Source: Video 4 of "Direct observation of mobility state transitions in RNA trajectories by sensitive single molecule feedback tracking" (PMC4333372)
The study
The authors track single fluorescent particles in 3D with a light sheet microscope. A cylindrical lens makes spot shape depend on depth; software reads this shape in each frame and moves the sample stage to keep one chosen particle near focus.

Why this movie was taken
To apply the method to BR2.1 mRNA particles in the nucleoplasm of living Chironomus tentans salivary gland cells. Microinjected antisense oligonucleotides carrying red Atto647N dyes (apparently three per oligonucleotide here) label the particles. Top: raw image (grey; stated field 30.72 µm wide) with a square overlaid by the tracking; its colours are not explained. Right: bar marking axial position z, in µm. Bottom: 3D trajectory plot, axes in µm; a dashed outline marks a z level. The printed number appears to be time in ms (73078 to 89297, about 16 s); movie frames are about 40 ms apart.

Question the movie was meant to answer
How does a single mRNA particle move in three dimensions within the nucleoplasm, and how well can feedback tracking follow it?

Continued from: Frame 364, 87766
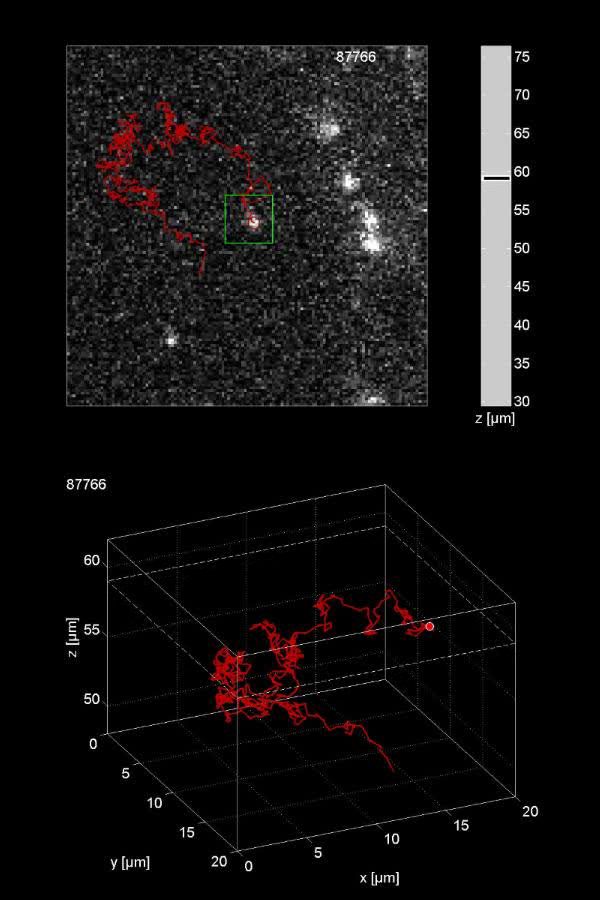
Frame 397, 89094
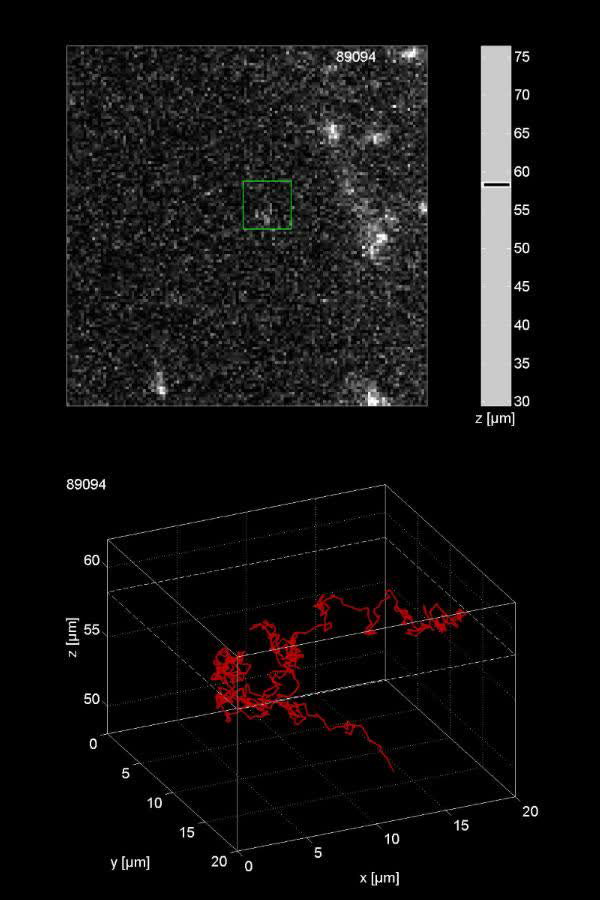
The mRNP wanders through one more small pocket until its track stops at 89062. It stays within about 2.5 µm sideways while z wavers between about 59.7 and 57.7 µm. Its lateral diffusion coefficient is still 1.5 to 1.9 µm²/s, so it has not slowed appreciably and need not be bound; chance reversals can hold it here. In the study's reconstruction this pocket lies about 3 to 4 µm inside the nuclear envelope, too far for contact with a pore.

The spot is still clear at 88984 and the path marker follows it to 89062. At 89094 only a weak smear remains in the square, and the path overlay and position marker are gone. So sudden a dimming means that the particle slipped out of focus or that its dyes bleached or blinked; the stage was near 58 µm and not moving fast.

The compact particle that recently appeared ends about 3.5 µm away from its first position, at a similar pace if it is the same one throughout, so the tracked mRNP's mobility is not exceptional. The far-side row again breaks up near 58 µm without moving, as expected if it is anchored outside the envelope.

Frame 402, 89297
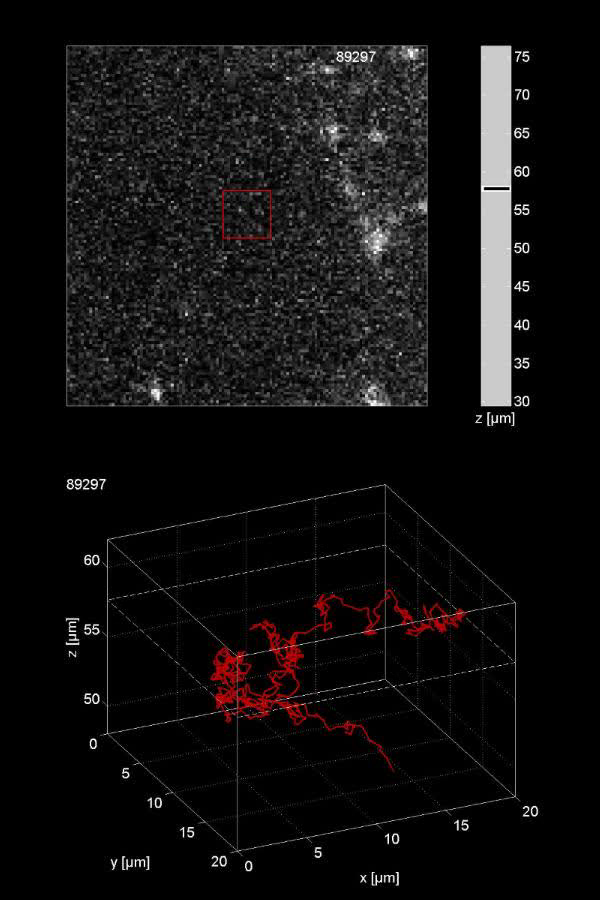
The mRNP's journey goes unrecorded from here: its faint smear persists at 89141 and is gone by 89187, and the path gains no length. The square shifts and changes state over seemingly empty nucleoplasm, so its state alone does not prove a particle is present. Distant signals stay bright, ruling out a general loss of light. At about 2 µm²/s a particle typically moves about 0.6 µm in depth within 100 ms, so it may have outrun the feedback, although bleaching remains possible. The study's reconstruction puts its last position some 3 to 4 µm inside the nuclear envelope, so this loss is not export.

The far-side row stays in place beyond the envelope, while a compact particle in the nucleoplasm shifts almost 1 µm in 200 ms, so mobile mRNPs inside the nucleus contrast with fixed material outside it.

Over 15.6 s, the recorded path spans roughly 8 µm in depth, with reversals, local knots and escapes. It fits free diffusion at about 2 µm²/s without a motor, provided the brief weak spells hid no swap.

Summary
Other work shows that Balbiani ring genes produce giant mRNAs, which are packaged into granules that diffuse through the nucleoplasm to reach nuclear pores [PMC5501912]. Here one labelled particle, probably a BR2.1 mRNP, makes that search without a steady heading. It travels about 5.5 µm sideways between 73531 and 74344. It then searches locally, doubling back repeatedly, and stays in a knot about 3 µm across from 78203 to 80391, which a reconstruction from the same study places against a polytene chromosome. It leaves through depth by 80922 and moves sideways, away from the chromosome, by 82203. After another local search, it breaks away by 85312, reaches about 59.3 µm in z by 86609, and wanders until its track stops at 89062, some 3 to 4 µm inside the nuclear envelope. Its signal is gone by 89187. Knots and escapes alternate, but the particle is never clearly held still. Free diffusion explains this without a motor. Other compact particles in the nucleoplasm also move, whereas the fixed far-side signals lie outside the envelope. No export is seen.

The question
The movie answers it largely for this one particle. The mRNP moves like a random walker at about 2.1 µm²/s laterally. Its mean squared displacement grows in proportion to time from 40 ms to 1.6 s, with no sign of tethering. Frames 78203, 82687 and 87531 show knots joined by freer stretches, but simulated free walks at this rate make equally compact knots. One path cannot exclude very brief contacts.

Feedback follows the particle for 15.6 s over roughly 8 µm of depth, which a fixed thin layer would miss. It is not seamless: the particle is missed at 73453 to 73500, 80359 and 80516, its signal weakens at 80016, around 81516 to 81594, at 81922 and at 85031 to 85125, and it is lost after 89062 (89297 shows an empty square). Each time it returns close by, so a swap is unlikely but not excluded.

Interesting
First, the far-side row of signals fades and returns in place as the layer moves (86156 to 86609; still present at 89297). It runs parallel to the reconstructed envelope and about 3 µm outside it. Anchoring is fairly sure, and a cytoplasmic position likely; it could be mRNA on endoplasmic reticulum, or probe trapped there. An endoplasmic reticulum marker and a control oligonucleotide would test this.

Second, this particle stays fast. Elsewhere, about half of BR mRNP jumps belong to slower fractions of 0.5 and 0.08 µm²/s [PMC2909143], yet every stretch here longer than half a second gives about 1.5 to 3.3 µm²/s, even beside the chromosome. That could mean that fast particles rarely switch, or that long tracks in open nucleoplasm were chosen. My confidence is moderate that no lasting slow state occurs. Many tracks, started without choosing by speed, would help.

Third, apparent structure in the path can mislead. The opening leg, about 3 µm in under 0.1 s, has no spot beneath its start and is probably a mislocalisation. The remaining 5.5 µm run is not exceptional: about half of simulated walks this long contain a run of 6 µm within 0.85 s. The knots (78203 to 80391, 82687 to 84734) are likewise within chance, although the chromosome must bound the first on one side. Imaging chromatin alongside inert beads of similar size would separate crowding from RNA-specific contacts.

